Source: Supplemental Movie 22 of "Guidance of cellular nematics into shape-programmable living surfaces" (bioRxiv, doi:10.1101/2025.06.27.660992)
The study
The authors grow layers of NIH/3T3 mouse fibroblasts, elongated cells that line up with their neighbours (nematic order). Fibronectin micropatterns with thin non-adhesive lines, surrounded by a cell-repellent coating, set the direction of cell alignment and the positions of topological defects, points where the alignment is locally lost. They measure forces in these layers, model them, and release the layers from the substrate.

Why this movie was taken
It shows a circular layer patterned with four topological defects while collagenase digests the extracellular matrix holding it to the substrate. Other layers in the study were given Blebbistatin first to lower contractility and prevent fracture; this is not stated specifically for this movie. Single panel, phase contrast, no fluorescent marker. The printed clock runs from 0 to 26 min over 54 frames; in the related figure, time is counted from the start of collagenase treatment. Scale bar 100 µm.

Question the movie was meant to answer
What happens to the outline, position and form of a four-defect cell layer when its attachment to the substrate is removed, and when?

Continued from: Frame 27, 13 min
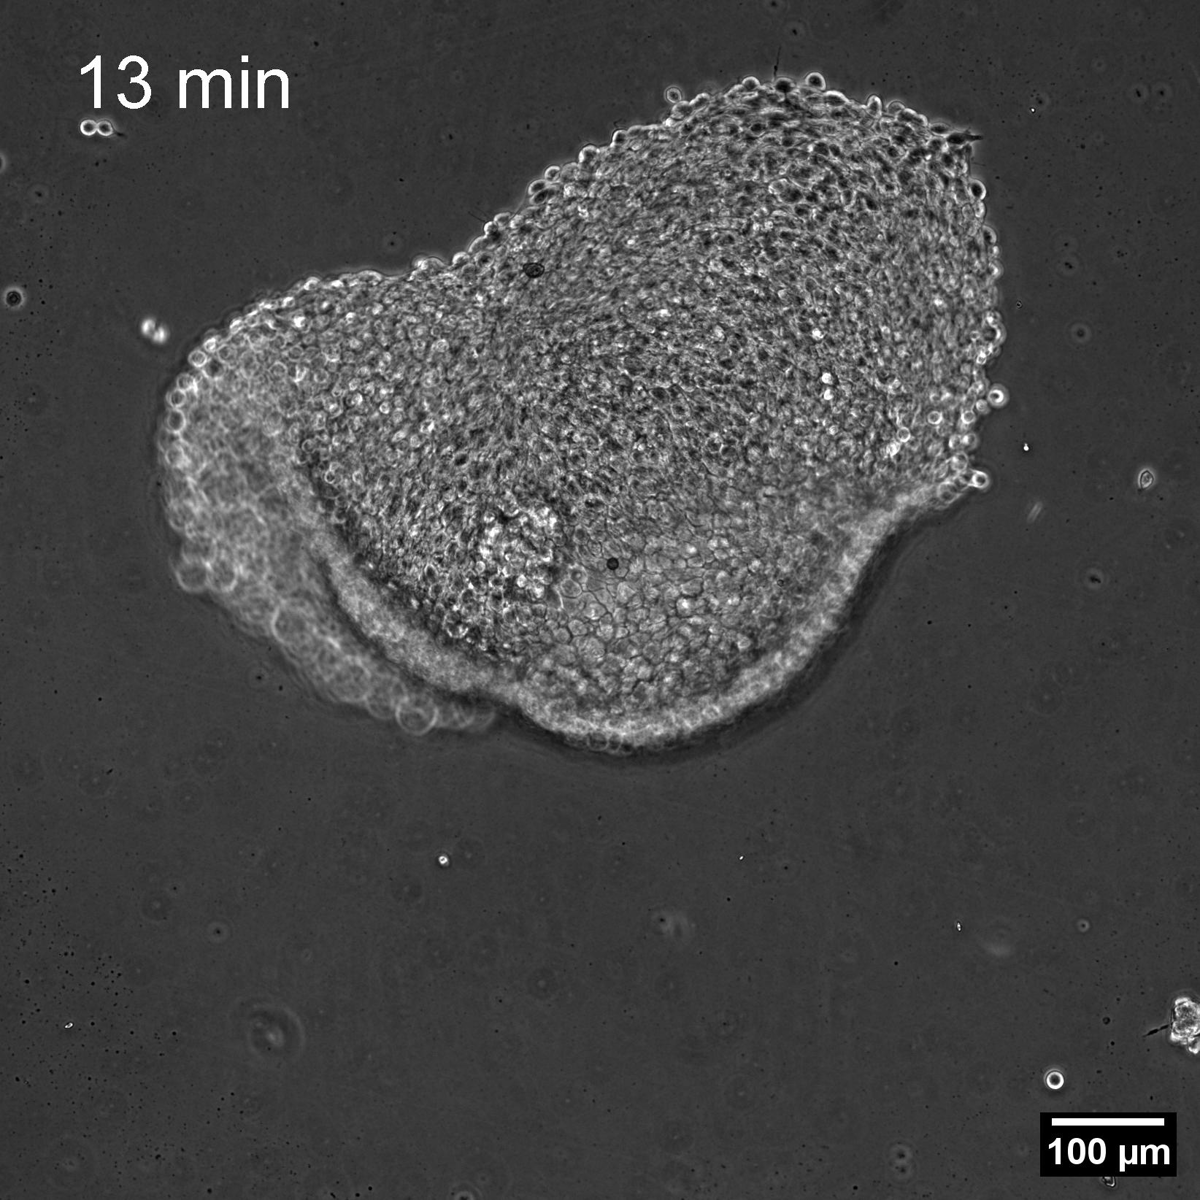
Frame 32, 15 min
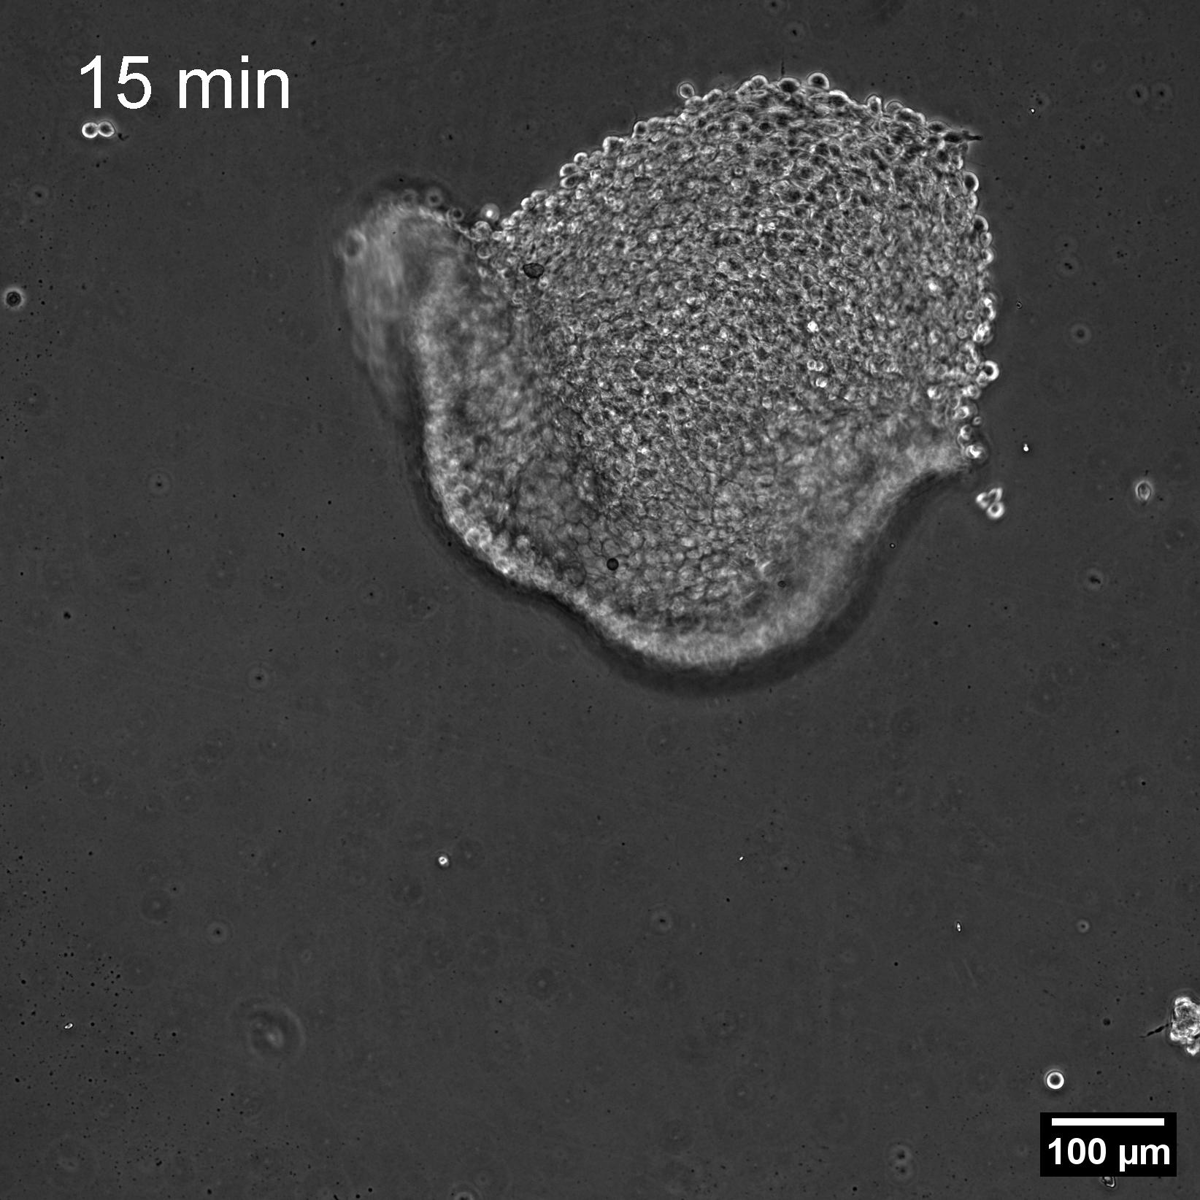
The second lobe now folds, so two of the three lobes have left the plane. Its tip moves inward by about 160 µm in roughly 2.5 min, and its rounded rim cells blur as they rise. Along the lobe's base the crease overtakes the rim and becomes the layer's outline, leaving only a defocused flap at the tip. The first fold's crease, continuous with this one, slows from about 45 to below 20 µm/min, perhaps because its tension is largely spent or the attached remainder resists.

Behind the new crease, a softly focused cobblestone zone spreads inward. The bright cluster shrinks as this zone reaches it and is gone by 15 min, either covered by the flap or merged into the detached sheet. My reading of it as the recoiled core is therefore less certain.

In the third lobe, cells nearer the fold become shorter and more rounded, suggesting adhesions are weakening there too. Dark, spread cells persist near its tethered tip, which stays put and holds the still-continuous layer.

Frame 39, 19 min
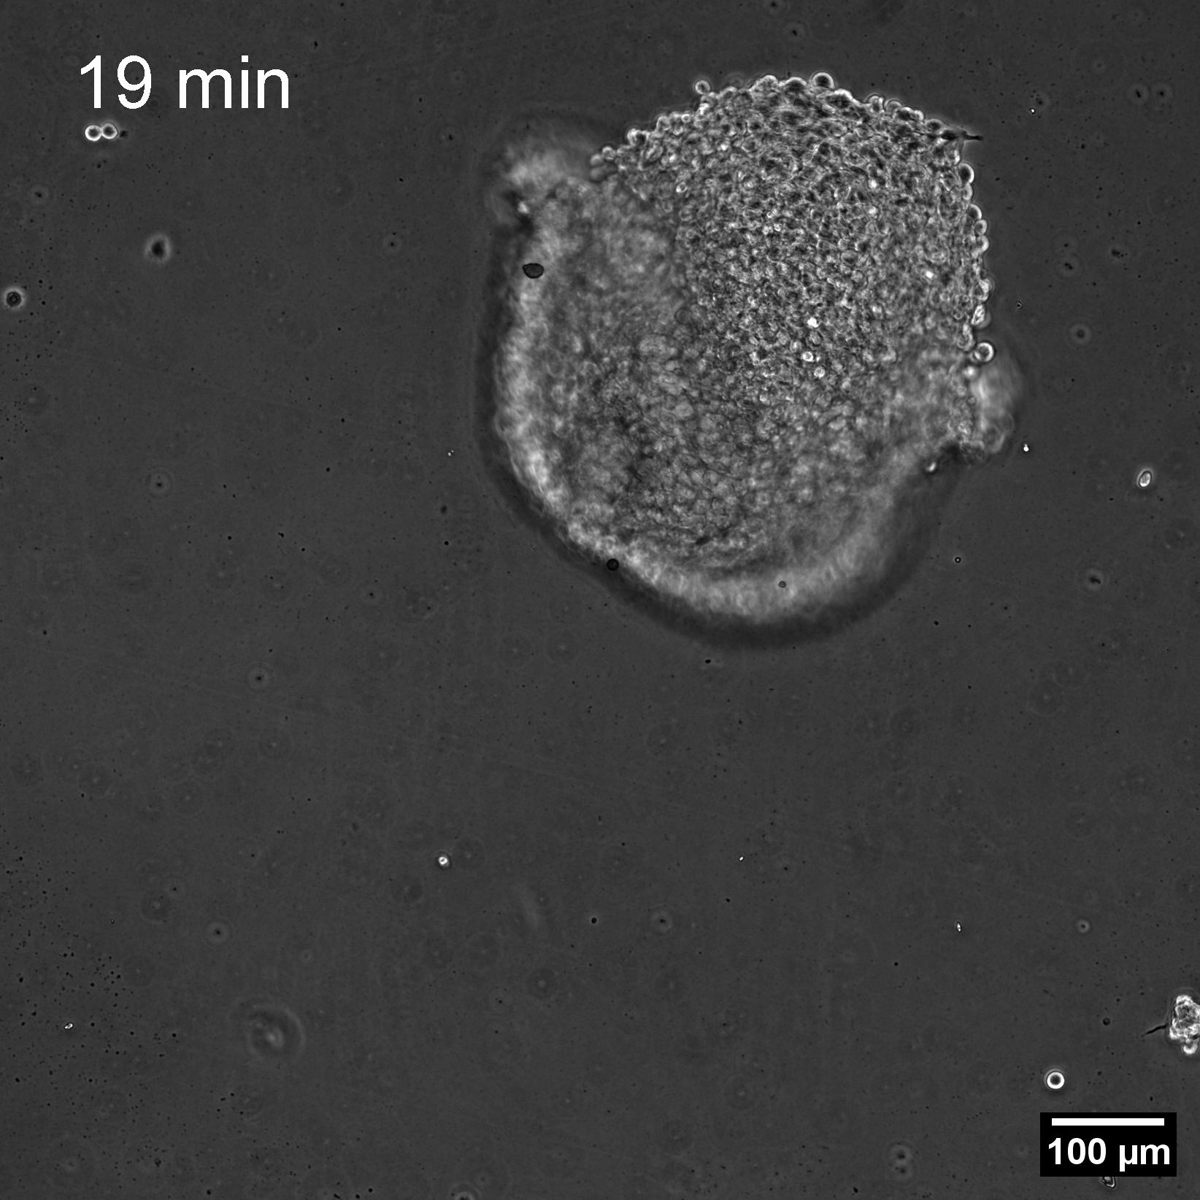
The two folds now merge into one continuous curved margin, so the freed part of the layer looks more like a shallow cup, attached at its third lobe. The indentation between the folded lobes smooths out, and the second lobe's tip travels about 140 µm toward the third, slowing toward the end. Its crease moves in by about 60 µm and the first lobe's by about 40 µm, passing specks that stay put.

The border between blurred and sharply focused cells moves more than 100 µm into the third lobe, outpacing the crease. Cells are therefore probably losing adhesion and lifting ahead of the fold. Cobblestone cells blur together with the rim, which suggests that a broad area is curving, so my earlier picture of flaps folded flat may be too simple. Whether it curves up or encloses fluid beneath is unresolved.

After about 17 min, the rim at the fold's other end rises into a blurred outward bulge. Dark, spread cells persist near the third lobe's tethered corner, which still holds the layer.

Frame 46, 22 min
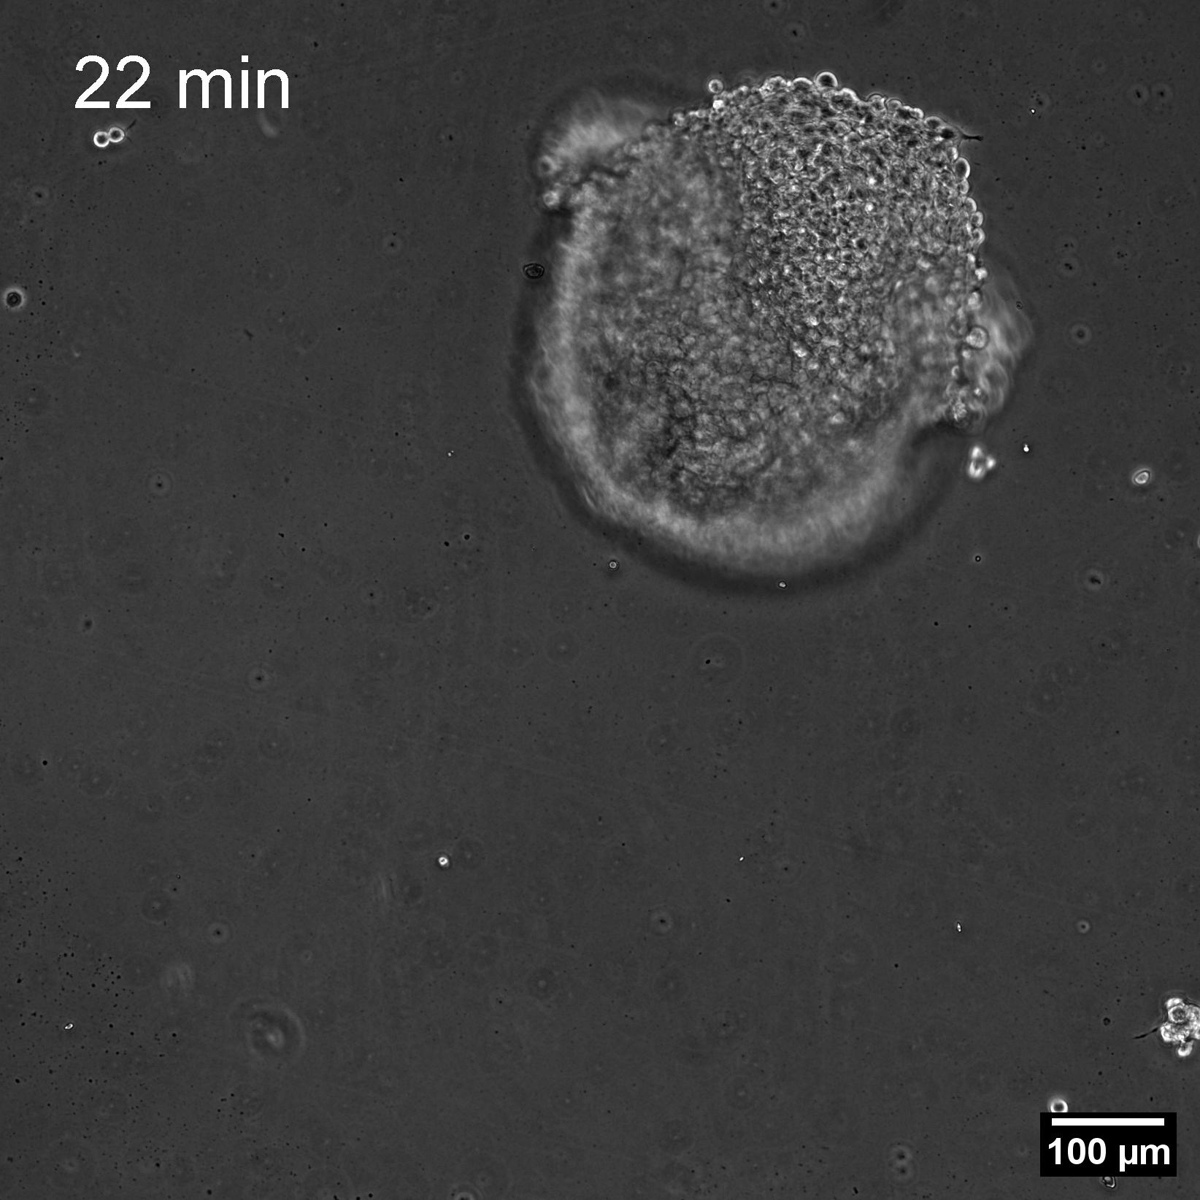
Detachment keeps eating into the third lobe, leaving a shrinking foothold at its outer end; the sharply focused area falls by about a third. The boundary between lifted, blurred cells and sharply focused ones advances roughly 50–100 µm on the second lobe's side, and by at least a similar order on the first fold's side. The curved margin follows by about 30–50 µm at much the same pace as before, baring specks fixed to the substrate. This steady progress suggests that loss of adhesion sets the rate, though drag on the bulky sheet could contribute.

Blurred bulges now flank the lobe at both ends of the curved margin. On one side the bulge extends past a row of rounded rim cells still in focus, so lifted tissue probably overhangs the attached edge, favouring a raised, inward-curving sheet. Finer dark creases in the freed region may be buckling.

The tethered corner and outer rim do not move, and darker cells persist there. The small clump of three rounded cells at the edge is not shed tissue: it drifted in from the medium near 15 min, settled in the notch beside the layer, and now swings back into view.

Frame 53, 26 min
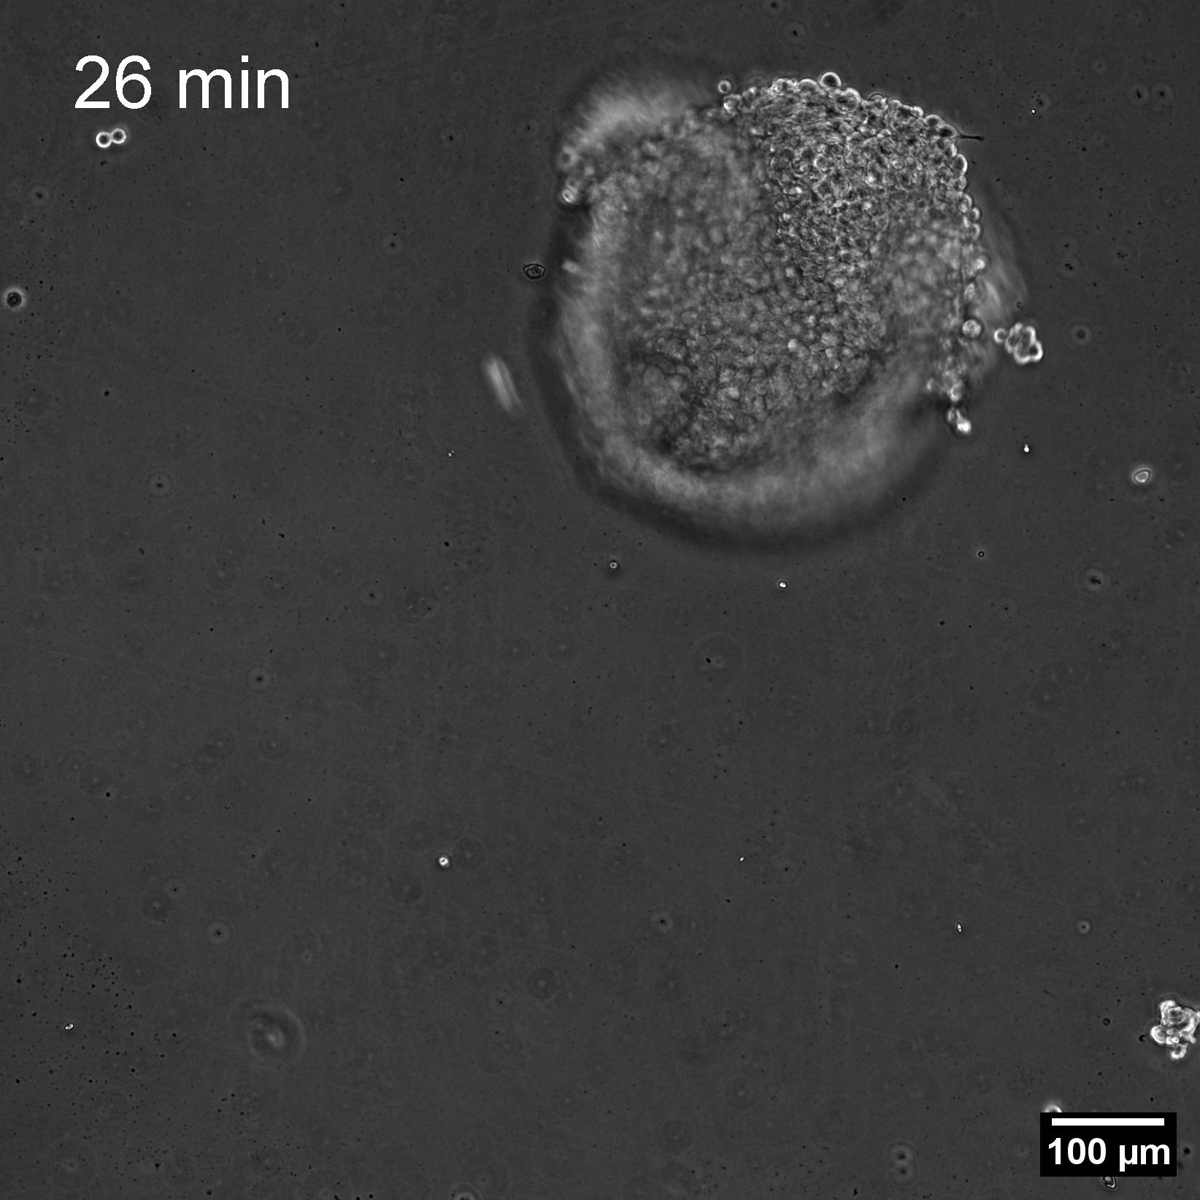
The layer keeps closing into a cup, still held at the outer end of its third lobe when the movie ends. On the first lobe's side its curved margin advances toward that foothold by about 40–45 µm, close to its earlier pace, but on the second lobe's side by only about 15–30 µm. The defocused band along it widens, suggesting the wall is rising. Lifted cells extend a further 20–50 µm into the attached zone on both flanks, and the sharply focused area shrinks by another quarter. The remaining sharply focused cells look more compact, with fewer dark, spread bodies, so adhesion is probably weakening even there. The tethered corner and outer rim stay put.

The three-cell clump moves with the nearby rim, so it is stuck to the layer; another cluster drifts in and stays loosely beside the overhang.

Over 26 min, then, the four-defect disc first drew in at its +1/2 regions, became three-lobed, and then detached lobe by lobe, its projection shrinking to about 400 µm across. The defects plausibly set the early shape, while uneven loss of adhesion probably shaped the later one-sided cup. No tear is visible.

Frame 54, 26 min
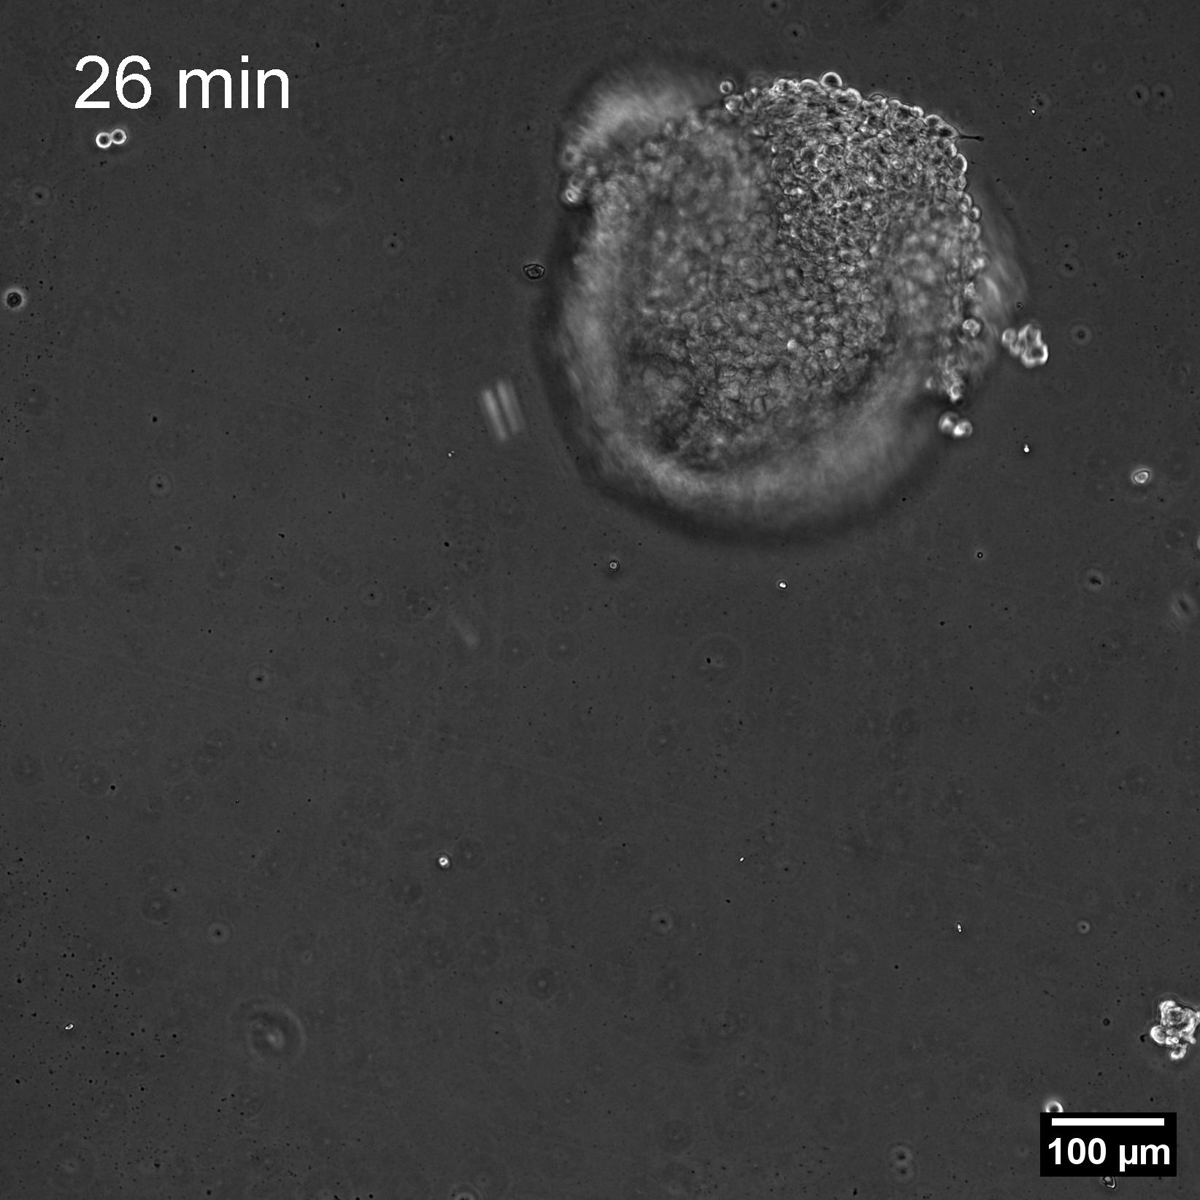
The layer is still closing slowly around its last foothold and is not yet free when the movie ends. In this last step, about half a minute long, the curved margin shifts only 5–8 µm toward the third lobe. That is barely above frame-to-frame variation, but it matches the earlier direction on both the lower margin and the side of the raised bulge. The tethered corner, the outer rim and the sharply focused cells there keep their places, so the remaining adhesions still hold against the layer's tension.

The small clump on the rim pivots without leaving, which suggests a loose cell-cell or matrix link. The drifted-in cluster moves about 5 µm outward, so it is not firmly attached.

The partly raised cup is therefore an intermediate state. Whether it would close completely or float away after the last attachment fails cannot be judged here.

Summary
Fibroblasts in this layer probably held tension that the anchored matrix balanced. As collagenase weakened that anchorage, the tension reshaped the sheet. At 0 min the layer was a disc slightly over 1 mm across, with a central −1/2 defect and three +1/2 regions near the rim. From about 2 min the rim drew in fastest beside the +1/2 regions, and by 7 min the disc had three lobes. Aligned cells converging there probably concentrated the inward pull; peeled 3T3 sheets elsewhere shrink most along the alignment direction, even when actin remodelling or Rho kinase is blocked, so stored elastic tension as well as active contraction may drive this (PMC13274700). Easier detachment at these sites could contribute.

Release then became uneven. One lobe lifted and folded from about 8 min, its outline retreating at about 70 µm/min, and a second retracted and lifted from about 11–13 min. The spread cells of the −1/2 core were lost near 13 min. By 19 min the bends had merged into a curved margin, and the sheet looked like a partly raised cup. It kept closing slowly until 26 min, tethered at the third lobe. No tear was visible, so cell-cell or remaining matrix links withstood the retraction.

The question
The movie answers this partly. The outline clearly changes from a disc (0 min) to three lobes (by 7 min), then to a two-lobed sheet with one folded side (10 min). A second lobe rises by 13 min, and the projection ends as a rounded patch about 400 µm across (22–26 min), roughly one seventh of the starting area. Its centre shifts by more than 300 µm toward the third lobe because that lobe's outer end stays attached, so this is one-sided retraction rather than drift of a free layer. The form becomes three-dimensional from about 8 min. Phase contrast cannot settle which way it curves, but a two-defect layer of the same study lifts its rim off the substrate plane around a centre that stays in it, and the study's simulation of four defects gives a cup with raised lobes, so an upward cup is likely. Full release never occurs, so the final free shape remains unknown.

Other patterns in the study support a role for the defects in the early outline: a six-defect layer with four +1/2 sites at its sides becomes four-cornered within about a minute, and a two-defect oval shortens by about a third along the line joining its defects but far less across it. The later one-sidedness is less likely to come from the pattern, because the simulated cup is much more regular; pinned points also stall peeling in other 3T3 sheets (PMC13274700).

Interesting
1. The −1/2 core kept dark, spread cells at 10 min after its neighbours had become compact, then lost them near 13 min. Its cells may adhere more strongly, bear less stress, or simply be sparser, as at −1/2 defects in mesothelial layers (PMC8337086). It did not open, although the study's unconfined high-tension layers typically fracture near such defects. I am confident of the delay, but not of its cause. Imaging paxillin, matrix, cell density and traction during digestion would separate these.

2. Elongated, aligned cells became rounded or cobblestone-like within minutes while the sheet stayed continuous (10–22 min), and near the core they did so almost without moving. Cell elongation may therefore depend on attachment and substrate tension, while cell-cell links persist. I am moderately sure, because tilting and defocus also alter apparent shape. Confocal imaging of membranes and N-cadherin, with and without Blebbistatin, would test this.

3. The three lobes released in sequence, and lifting cells ran ahead of the curved margin. Peeling may concentrate load at the detachment edge, but uneven collagenase access or initial adhesion could also choose the order. The sequence is clear; the mechanism is a guess. Repeated layers, controlled enzyme flow and fast three-dimensional imaging with labelled matrix would distinguish these.

